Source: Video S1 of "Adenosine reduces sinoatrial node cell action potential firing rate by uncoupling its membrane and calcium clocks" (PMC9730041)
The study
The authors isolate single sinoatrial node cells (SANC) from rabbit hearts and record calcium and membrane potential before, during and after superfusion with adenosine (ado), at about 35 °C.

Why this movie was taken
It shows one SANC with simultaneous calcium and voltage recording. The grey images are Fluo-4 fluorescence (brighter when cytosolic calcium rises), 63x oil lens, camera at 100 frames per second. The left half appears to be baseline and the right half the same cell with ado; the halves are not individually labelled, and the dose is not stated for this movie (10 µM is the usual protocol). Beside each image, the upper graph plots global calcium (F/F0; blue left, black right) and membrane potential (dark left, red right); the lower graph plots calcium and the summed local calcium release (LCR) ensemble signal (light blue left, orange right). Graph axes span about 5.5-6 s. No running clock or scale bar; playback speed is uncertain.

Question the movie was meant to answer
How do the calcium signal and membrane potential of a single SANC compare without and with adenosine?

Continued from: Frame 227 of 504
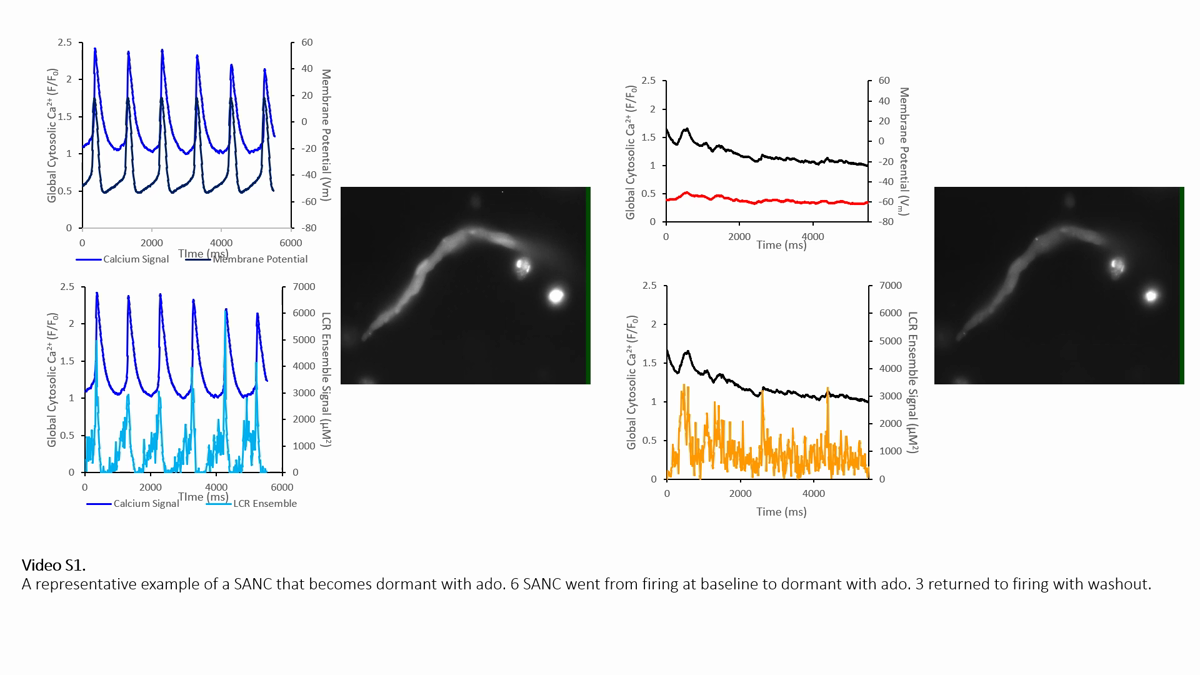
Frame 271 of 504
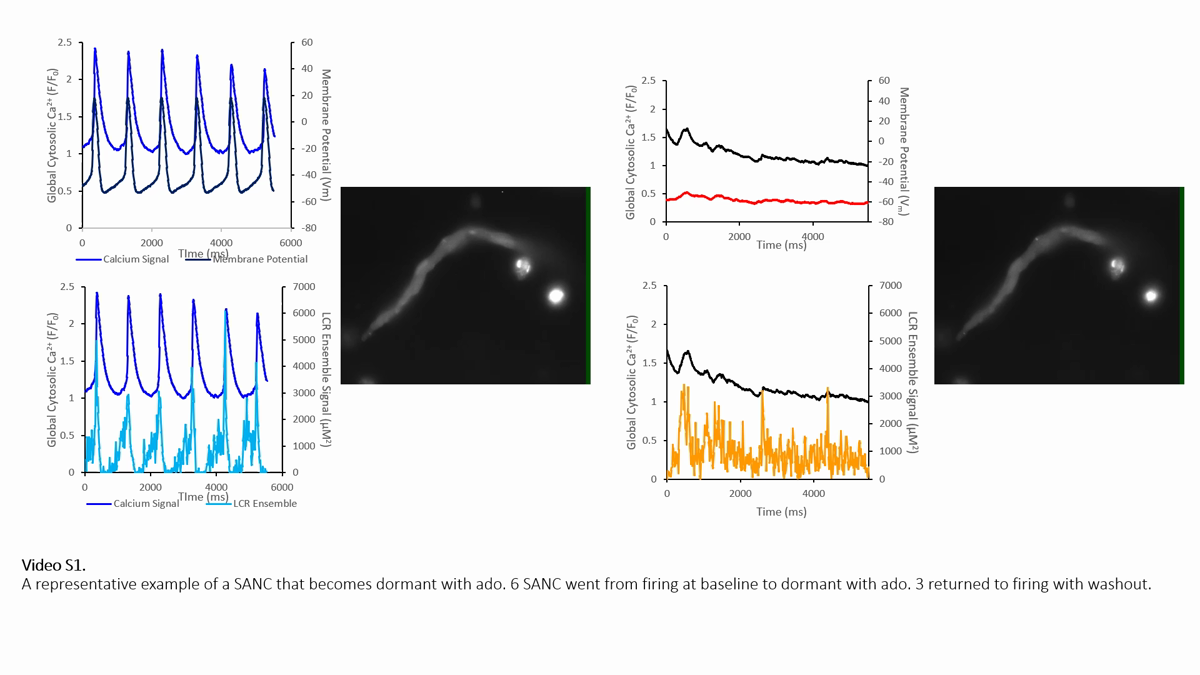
The baseline cell clears its third transient and returns to diastole. Fluo-4 fades along the whole visible length, most noticeably up to about frame 249, and reaches its diastolic low near frame 271, with no new cell-wide rise. This repeats the previous cycle. Frame 271 is about 0.7 s after the peak at 11 ms per frame, when the traces show LCR activity building and voltage creeping toward the next threshold. A few weak releases are already visible, on the long arm near frame 250 and just past the bend near frame 261, so some sites recover earlier than others.

With adenosine, small releases appear near the tip of the long arm around frame 233 and past the bend around frame 252, without spreading. The adenosine trace contains brief surges that reach about 3000 on the LCR scale, similar to some baseline peaks, while voltage stays near -60 mV. A brief burst is therefore not enough. Probably the exchanger current it generates is too short-lived, and the membrane, if GIRK channels are open, is too strongly held by potassium current.

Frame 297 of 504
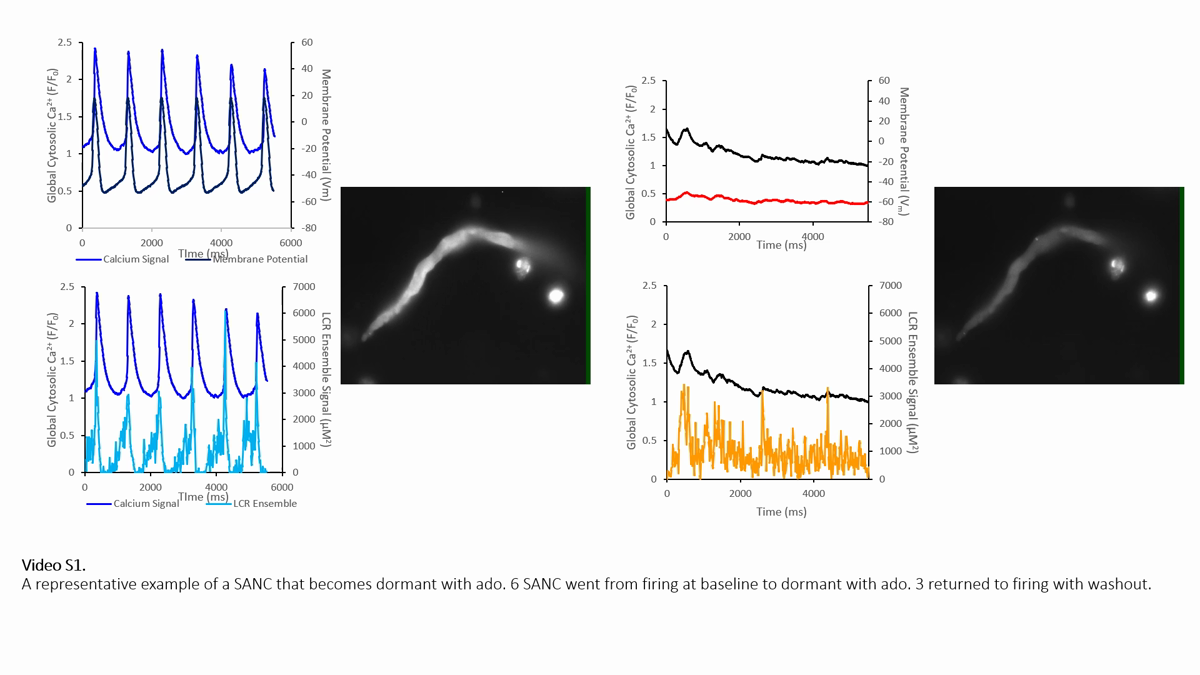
The baseline cell reaches threshold a fourth time, after another visible build-up of local release. Patches brighten at the bend and on the long arm near frames 280-281, on the upper and middle long arm near 286-287, and at several places by 291-294. The action potential then triggers release throughout the cell, which is bright along its whole visible length by frame 297. Even the faint, out-of-focus stretch beyond the bend lights up within the same frame or so, so excitation probably reaches that end too.

This rise comes 92 frames after the third rather than 88, about 45 ms later, and the trace shows the same longer interval. Such small cycle-to-cycle variation is expected if LCR timing helps set threshold. The slow voltage climb probably also brings low-threshold Cav1.3 channels into play; in mouse SANC these operate between about -60 and -40 mV and help generate diastolic LCRs [PMC8997967], whose exchanger current drives further depolarisation.

With adenosine, single sites fire near frames 286 and 293, the first on the same upper-arm spot the baseline cell uses, yet no transient follows. At about -60 mV few Cav1.3 channels should open, so this mutual reinforcement probably cannot start. Low voltage may thus help keep release disorganised, as well as result from it.

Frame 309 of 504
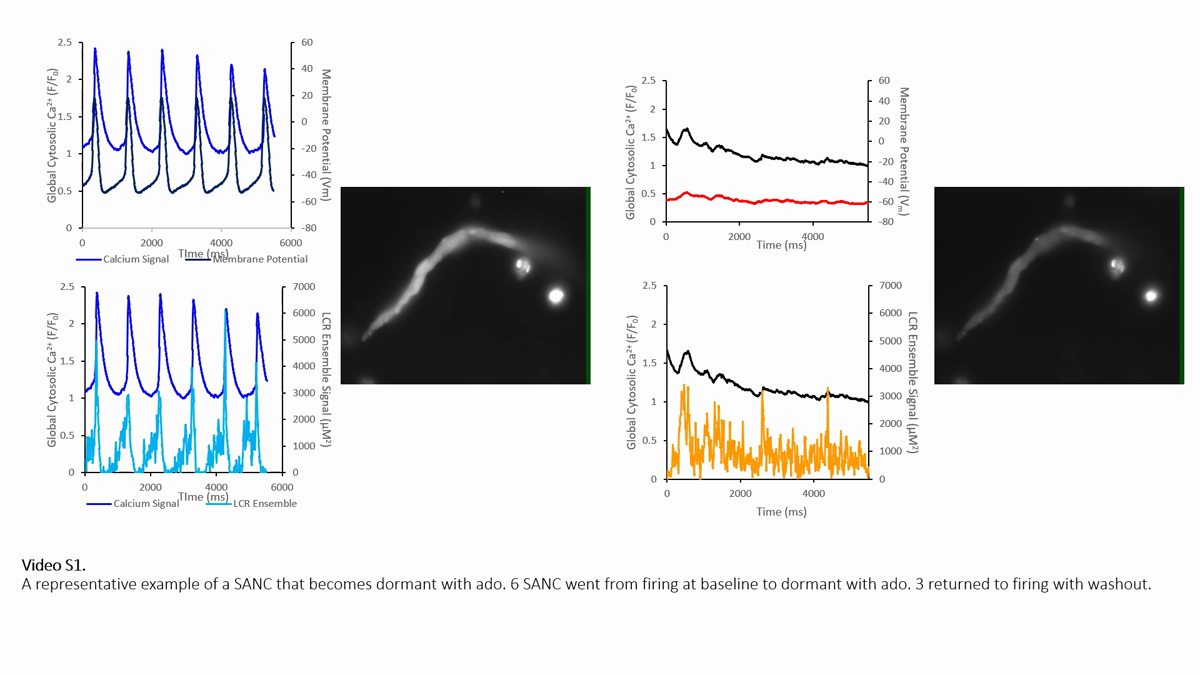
The baseline cell peaks in its fourth calcium transient and begins clearing it, as release ends and SERCA and sodium-calcium exchange take over. Fluo-4 brightens slightly to a maximum near frame 299, then dims along the whole visible length through frame 309, still well above its diastolic low. The mottling at frame 297 fades faster than the overall brightness, probably as calcium diffuses away from uneven release sites.

In the trace this peak is slightly lower than the first three, about 2.3. Spike height is unchanged, so the electrical trigger appears preserved. The drop need not mean a smaller release: Fluo-4 in the resting cell and the glow of the neighbouring bodies have both faded by about 5% since the start, so dye bleaching could account for a loss of this size.

With adenosine, one small release appears in the middle of the long arm near frame 303, and the cell shows no transient.

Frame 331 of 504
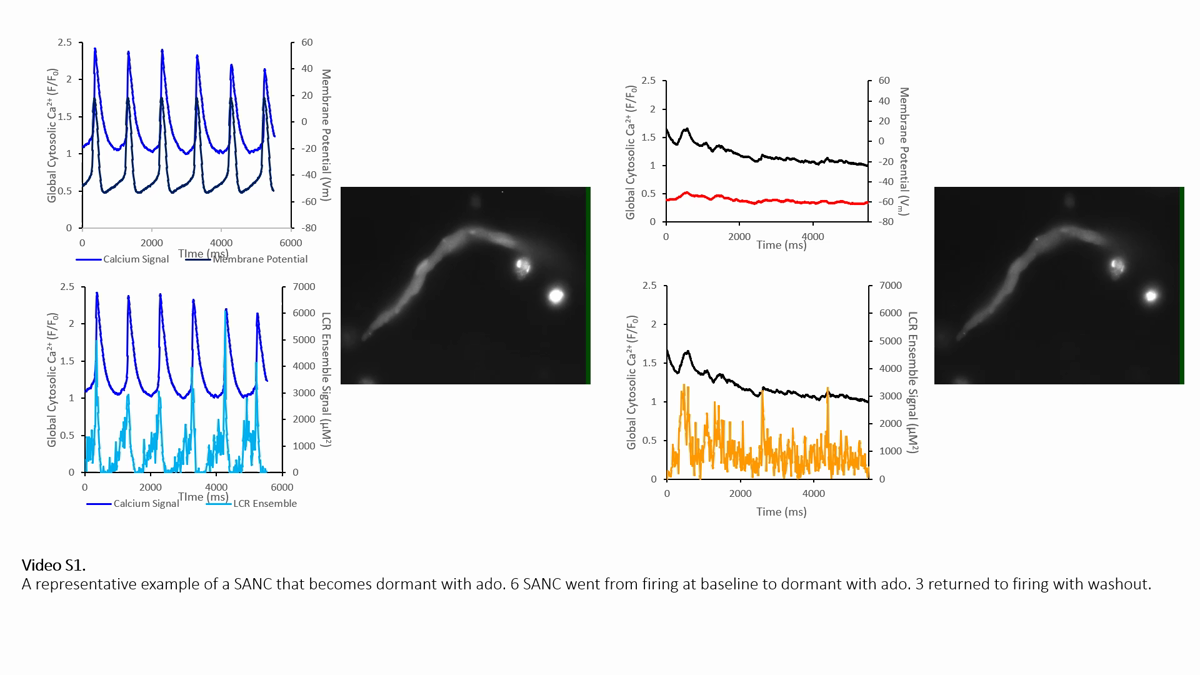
The baseline cell is clearing calcium from its fourth beat and is probably entering early diastole. Fluo-4 fades along the whole visible length through frame 331, about 0.35 s after the peak at 11 ms per frame, with no patch persisting or spreading. As in the earlier beats, half the rise is gone in about 150 ms, so SERCA and sodium-calcium exchange still seem to clear calcium well. By now the voltage trace is near its most negative level, and the LCR signal is almost silent.

This recovery has a price: SERCA spends about one ATP for every two calcium ions it returns to the store, and the sodium-potassium pump must export the sodium brought in by the exchanger. Adenosine accumulates when heart tissue breaks down ATP faster than it replaces it, so dormancy could spare energy, although this movie does not measure that.

With adenosine, the cell makes a broad release at the bend near frame 310, the site that fired near frame 124. Fluo-4 along the whole cell then drifts up by a few percent to about frame 325, while the neighbouring bodies do not brighten. Resting calcium may be rising slowly, but this is far smaller and slower than a transient.

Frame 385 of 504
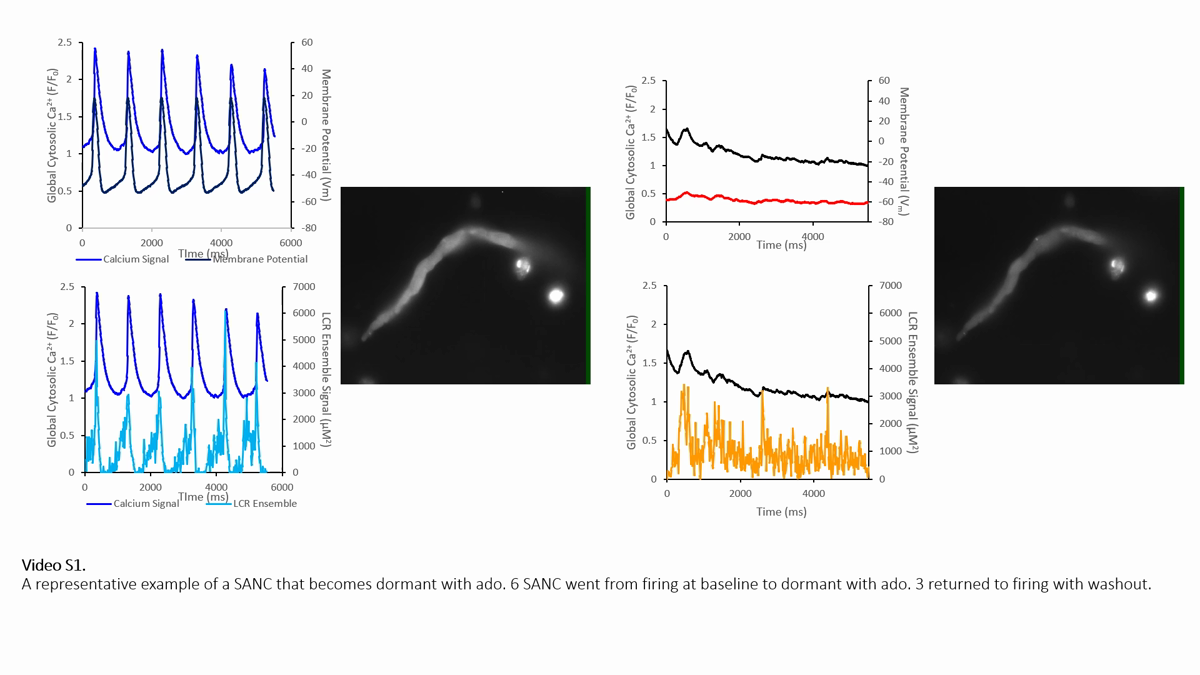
The baseline cell completes another diastole and starts its fifth beat, again after visible local releases. Weak patches near frame 342 and a bright one on the upper long arm near frame 359 come first. More follow on the long arm near 377-379 and past the bend by 383. Frame 385 then catches the whole visible length, including the faint stretch beyond the bend, part-way up its rise. The upper-arm spot at 359 also fired around frames 100 and 286, so this cell has favoured release sites, perhaps larger ryanodine receptor clusters.

This beat comes about 89 frames after the fourth, so timing holds although the trace peak is lower, about 2.2. Any modest store loss has therefore not delayed threshold, perhaps because the funny current and calcium channels share the work with exchanger current.

The trace gives this beat its tallest LCR peak, about 6000, but the build-up earlier in diastole resembles other cycles. With no earlier beat and no larger transient, much of that peak probably reflects the onset of the transient itself rather than extra diastolic release.

With adenosine, the cell fires no beat. Its resting Fluo-4 reaches its highest level near frame 368, about 17% above its low near frame 115, mostly toward the tip of the long arm.

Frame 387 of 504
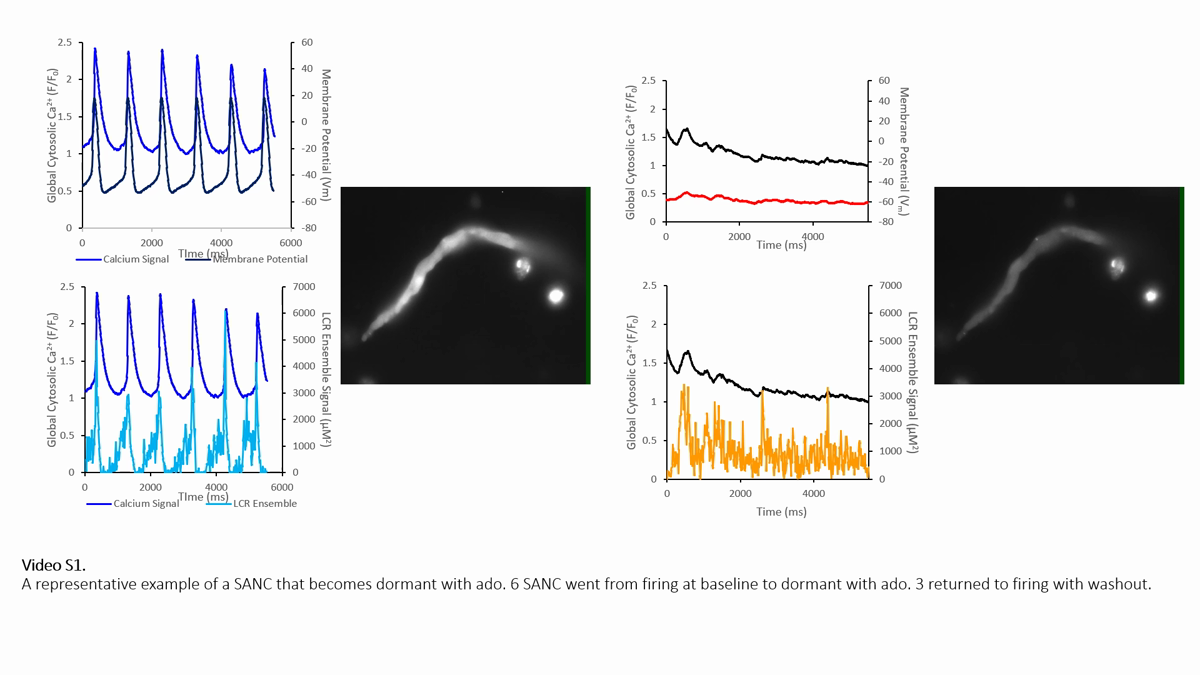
The baseline cell completes the steep part of its fifth calcium transient, with release outpacing removal. Fluo-4 brightens at each step along the whole visible length, including the faint stretch beyond the bend, over about 22 ms at 11 ms per frame, and is almost at its peak by frame 387.

No bright front travels along the cell: all parts reach half-brightness within one frame of each other, which again fits an action potential triggering release sites nearly together. The rise may still take a few frames because SANC have few T-tubules: calcium entering at the surface first triggers release beneath the membrane, then must spread inward by diffusion and perhaps further release. Fluo-4 binding and staggered site opening could also slow it, and this widefield view cannot separate rim from core. The middle of the long arm glows most, perhaps because the cell is thicker or release sites denser there.

With adenosine, the cell shows no clear change.

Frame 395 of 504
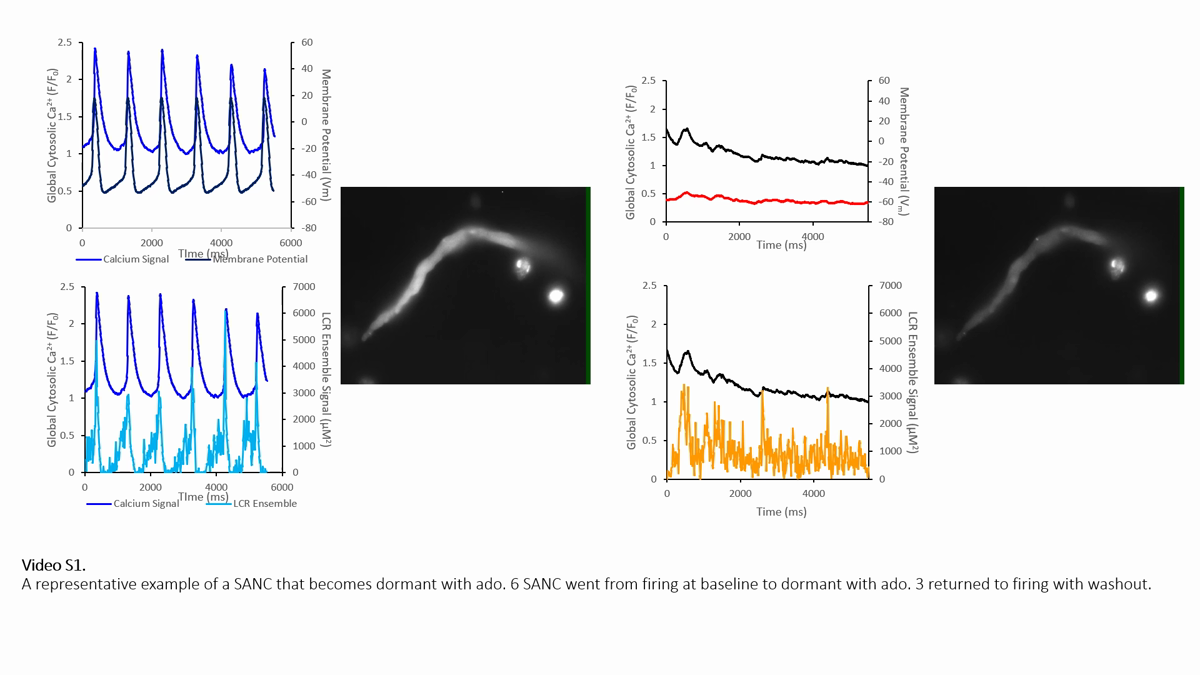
The baseline cell passes the peak of its fifth calcium transient as release gives way to removal. Fluo-4 is at its maximum near frame 388, then dims along the whole visible length by frame 395. Over the same roughly 90 ms, the patchy glow becomes smoother, and it does so faster than the cell dims. The same happened early in the earlier transients, which strengthens the idea that calcium starts at uneven release sites and then diffuses between them. The smoothing proceeds frame by frame, so a compression step is unlikely to explain it.

Release probably stops because local stores run down and ryanodine receptors close. Rising calcium also inactivates L-type channels, limiting further entry, while delayed-rectifier potassium current probably drives the repolarisation seen in the voltage trace.

With adenosine, the cell fires no beat up to frame 394. At frame 395 its clip starts again from the beginning, so the small drop in Fluo-4 there is a splice and not a fall in calcium.

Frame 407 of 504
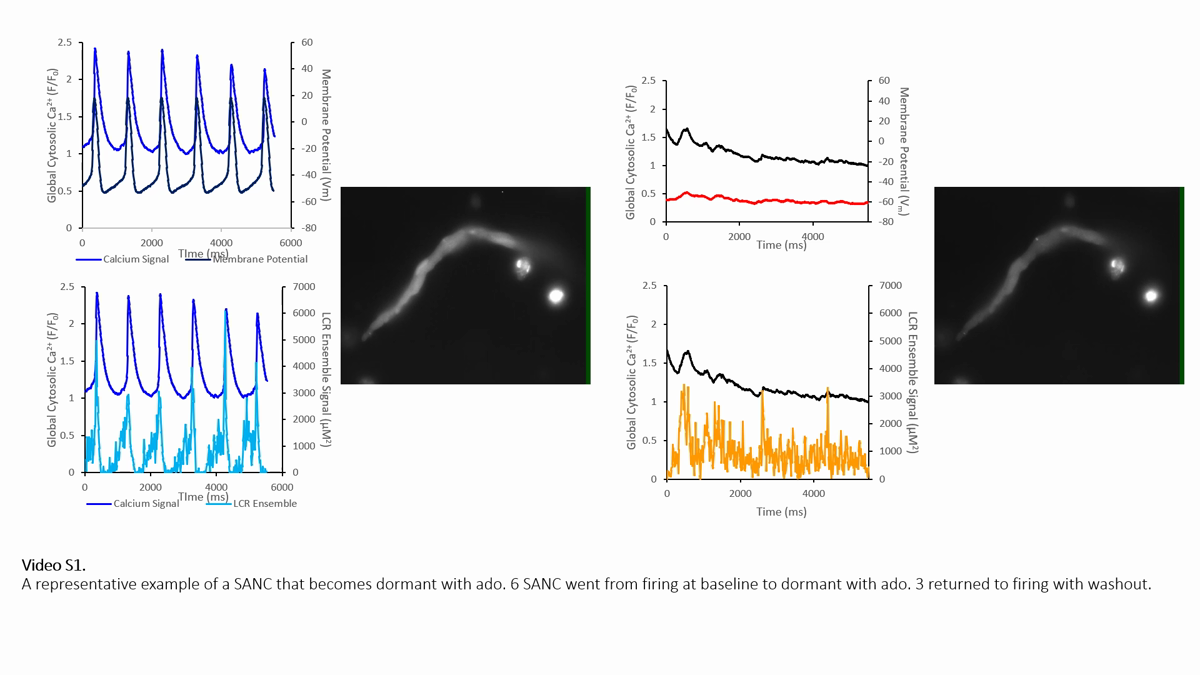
The baseline cell clears calcium steeply after its fifth peak. Fluo-4 dims steadily along the whole visible length from frame 395 to 407, about 0.13 s, while the neighbouring bodies stay bright. This is the fast part of the decline, when calcium is still high and SERCA and sodium-calcium exchange have most to move. The trace's LCR signal collapses at this phase, as expected if the sites have just discharged together.

The adenosine clip is now repeating its opening, so the release on the long arm near frame 400 is the one first seen near frame 6, not a new event. It is still instructive: even this strong local release stays confined and starts no transient. In the adenosine trace, the late LCR surge near 4.4 s likewise gives only a small calcium bump, with voltage near -60 mV. At that voltage the exchanger should have a strong inward drive for a given calcium rise, so the shortfall probably lies in how little calcium is released together, and in opposing potassium current.

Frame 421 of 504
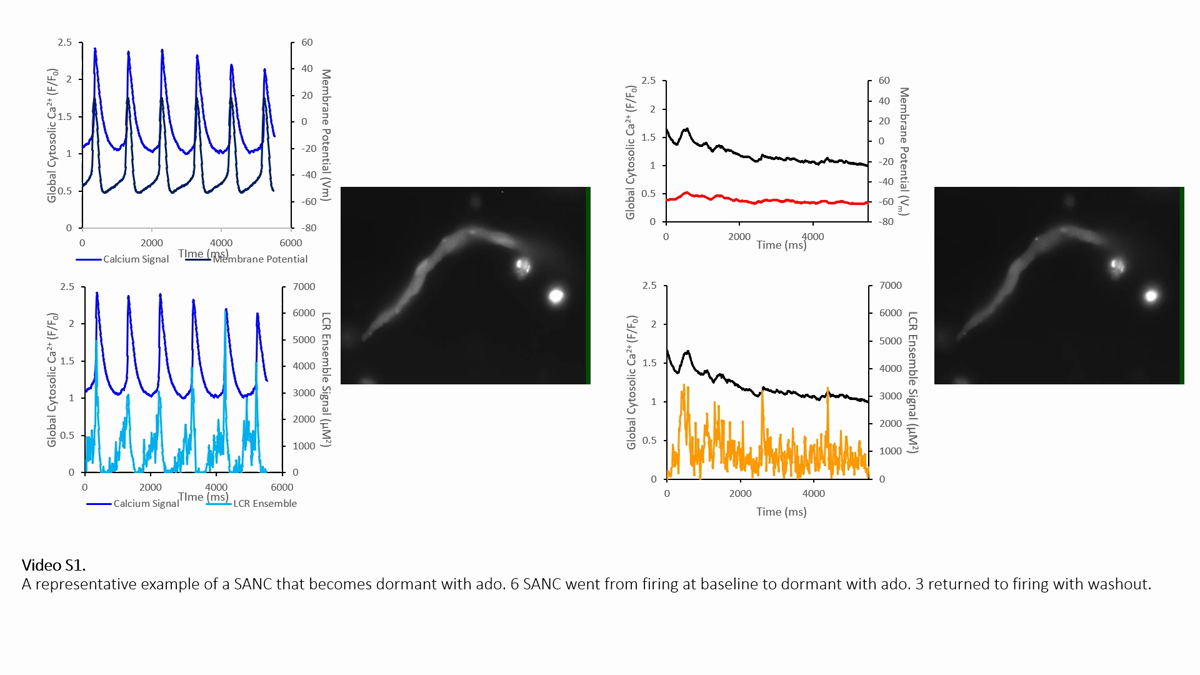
The baseline cell is finishing the main part of its fifth calcium clearance and is probably reaching its most negative voltage. Fluo-4 dims further along the whole visible length from frame 407 to 421, about 0.36 s after the peak at 11 ms per frame, with no patch persisting. The decline looks like that of earlier beats, so removal still seems intact despite the smaller transient.

The traces allow a useful comparison: at this phase the baseline membrane bottoms out near -53 mV, while with adenosine it settles several millivolts lower, near -60 mV. Hyperpolarisation opens funny-current (HCN) channels, so by voltage alone the dormant cell should gain some inward current. It still fails to fire, probably because lower cAMP makes these channels harder to open and GIRK potassium current offsets what they supply, though neither current is measured here.

The adenosine image is still repeating its opening frames and adds no new information.

